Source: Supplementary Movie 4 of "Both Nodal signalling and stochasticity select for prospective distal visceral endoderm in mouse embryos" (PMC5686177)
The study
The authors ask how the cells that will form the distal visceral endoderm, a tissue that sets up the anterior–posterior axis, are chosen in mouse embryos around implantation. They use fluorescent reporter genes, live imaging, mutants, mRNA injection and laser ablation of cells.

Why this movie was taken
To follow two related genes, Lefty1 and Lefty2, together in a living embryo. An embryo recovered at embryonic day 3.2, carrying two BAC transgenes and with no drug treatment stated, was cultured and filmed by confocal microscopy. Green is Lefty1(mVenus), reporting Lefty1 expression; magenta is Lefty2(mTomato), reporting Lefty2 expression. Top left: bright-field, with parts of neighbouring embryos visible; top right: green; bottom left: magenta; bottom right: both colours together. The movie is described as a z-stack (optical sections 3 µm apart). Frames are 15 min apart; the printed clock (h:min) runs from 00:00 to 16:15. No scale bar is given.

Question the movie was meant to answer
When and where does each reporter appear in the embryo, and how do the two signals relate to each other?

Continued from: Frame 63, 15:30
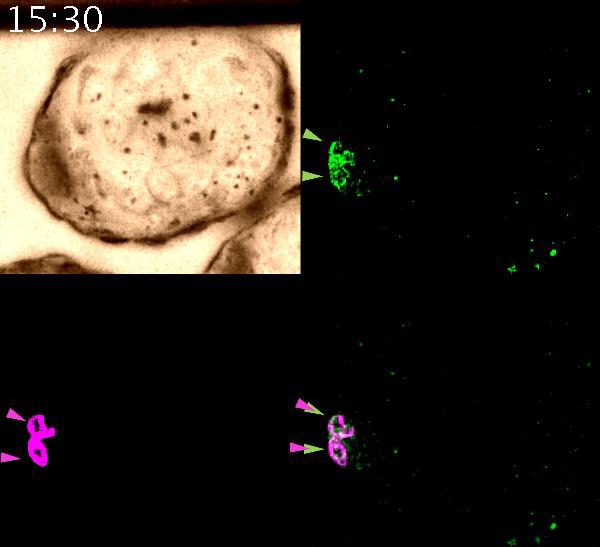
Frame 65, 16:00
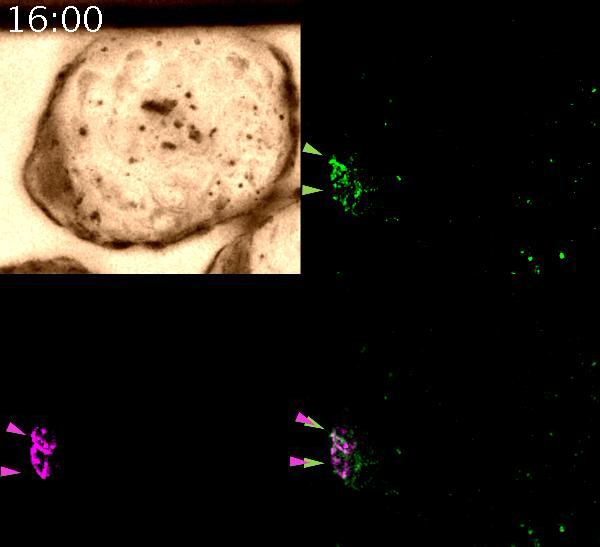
The two Lefty2-positive compartments persist, which supports my reading of two daughter cells but does not prove a division. At 15:45 Lefty2(mTomato) still forms two rings meeting at a waist. By 16:00 the lower ring has lengthened into an open loop and the upper one is more compact and broken, but the whole label remains about 20 µm long on the assumed scale, without returning to one compartment.

Lefty2 borders become thinner and patchier while Lefty1(mVenus) also loses density over the pair. Fluorescent proteins usually outlast half an hour, so joint dimming more likely reflects the cells tilting or moving deeper than either gene switching off. The ICM's more pointed outline and the slight shift of wall granules fit such movement.

Lefty1 still overlaps both cells, but more of it now lies on the cavity side of the lower cell, outside the Lefty2 outline. This again favours Lefty1-only neighbours, though a thin, weakly Lefty2-labelled part of the pair remains possible.

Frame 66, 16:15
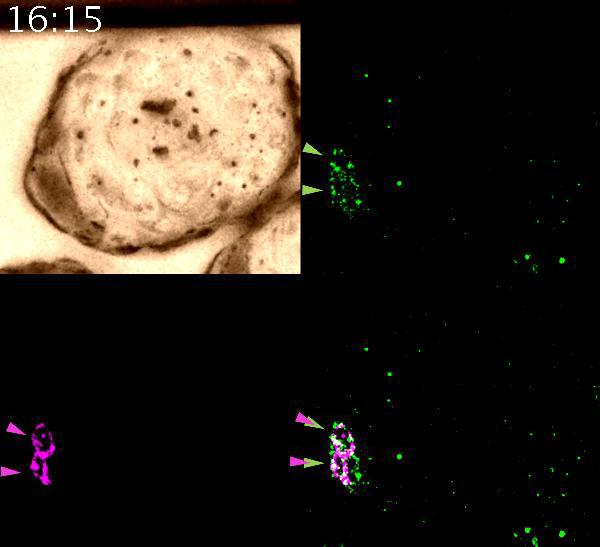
The two compartments expressing both Lefty genes persist to the end, 45 minutes after they separated, so two daughter cells remain the best reading. The upper Lefty2(mTomato) ring reopens into an oval while the lower one narrows, reversing their 16:00 shapes. They still meet at the waist, and the label now spans about 22 µm on the assumed scale. Tilt or squeezing could alternate the shapes this way, and a sharper cavity-facing ICM edge suggests a changed view or focus.

Lefty1(mVenus) thins to discrete specks over both compartments, too quickly to show the gene switching off. The overlay's stronger overlap is not a gain, since neither channel alone brightens clearly. Round mVenus spots away from the ICM lack Lefty2 and are probably debris.

Overall, Lefty1 was detected first, Lefty2 from about 07:15 to 08:45, and Lefty2 stayed at one ICM site within a broader Lefty1 region. Detection limits leave the true order open, and division, fate and any Nodal dependence remain untested here.

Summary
The mouse blastocyst holds an ICM against one wall of a fluid-filled trophectoderm shell, and Lefty1 and Lefty2, secreted Nodal inhibitors, report which ICM cells have switched on these genes. For the first seven hours the ICM end contained only spotty Lefty1(mVenus), and several bright bodies, including the notch patch prominent at 06:15, later shrank or broke up like debris. Lefty2(mTomato) appeared as a small spot at 07:15 and formed a cell-sized outline by 08:45. That cell then accumulated reporter, with a closed outline by 10:30, while Lefty1 rose mainly within it; by 13:15 both reporters shared one ring. Lefty1 also extended toward the cavity, probably into Lefty2-negative neighbours. The blastocyst contracted partly around 07:00 and 11:45, and slackened briefly at 14:30, re-expanding each time. The label rearranged into two adjoining gaps at 14:00–14:45, closed to one compartment by 15:15, and from 15:30 formed two joined compartments, probably daughter cells, which persisted to 16:15. Their fate was not followed.

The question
The movie answers this partly. Both reporters appear in the ICM. Lefty2 arises at one site between 07:15 and 08:45 and stays there. Lefty1 covers about 40% of the Lefty2 outline at 11:00 and about 70% by 13:15, so at least one cell very probably expresses both genes. Lefty1 extends beyond the Lefty2 outline (11:45–12:30), suggesting a wider Lefty1 domain, though sudden Lefty1 gains at 11:45 and 14:30 came as the embryo contracted or slackened. Two co-expressing compartments are seen from 15:30 to 16:15. Which gene starts first remains unclear. The authors' arrowheads mark Lefty1 at 07:15 and Lefty2 at 08:00, but a Lefty2 spot is already visible at 07:15. Earlier mVenus spots were solid, whereas in a companion embryo the same reporter outlines cells, so many were probably debris. The reporters may also differ in maturation and sensitivity, and one embryo cannot show how typical this is.

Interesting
First, Lefty2 stayed at one site for about eight hours. Secreted Lefty might keep neighbours from responding to Nodal, or only one cell may have exceeded detection. Confidence is high for the pattern, low for the cause. Ablating this cell, or comparing Lefty mutants with Nodal-inhibited embryos, would test whether other cells then switch on.

Second, the label separated into two compartments at 15:30. Division could pass both reporters to daughters without fresh activation. I am moderately sure, because an earlier apparent pair at 14:45 merged again. A chromatin marker, a membrane marker and faster imaging would settle it; a destabilized reporter would separate inheritance from new transcription.

Third, when the blastocyst contracted at 11:45, the Lefty2 cell shortened from about 19 to 16 µm and Lefty1 signal rose within 15 minutes; a similar Lefty1 surge at 14:30 reversed as the wall tightened. Cavity pressure may stretch these cells, and slackening may stack them so that reporter signal looks stronger. Confidence is moderate for the coincidence, low for any effect on signalling. Draining or inflating the blastocoel during three-dimensional imaging, with a constitutive membrane marker as reference, would test both.

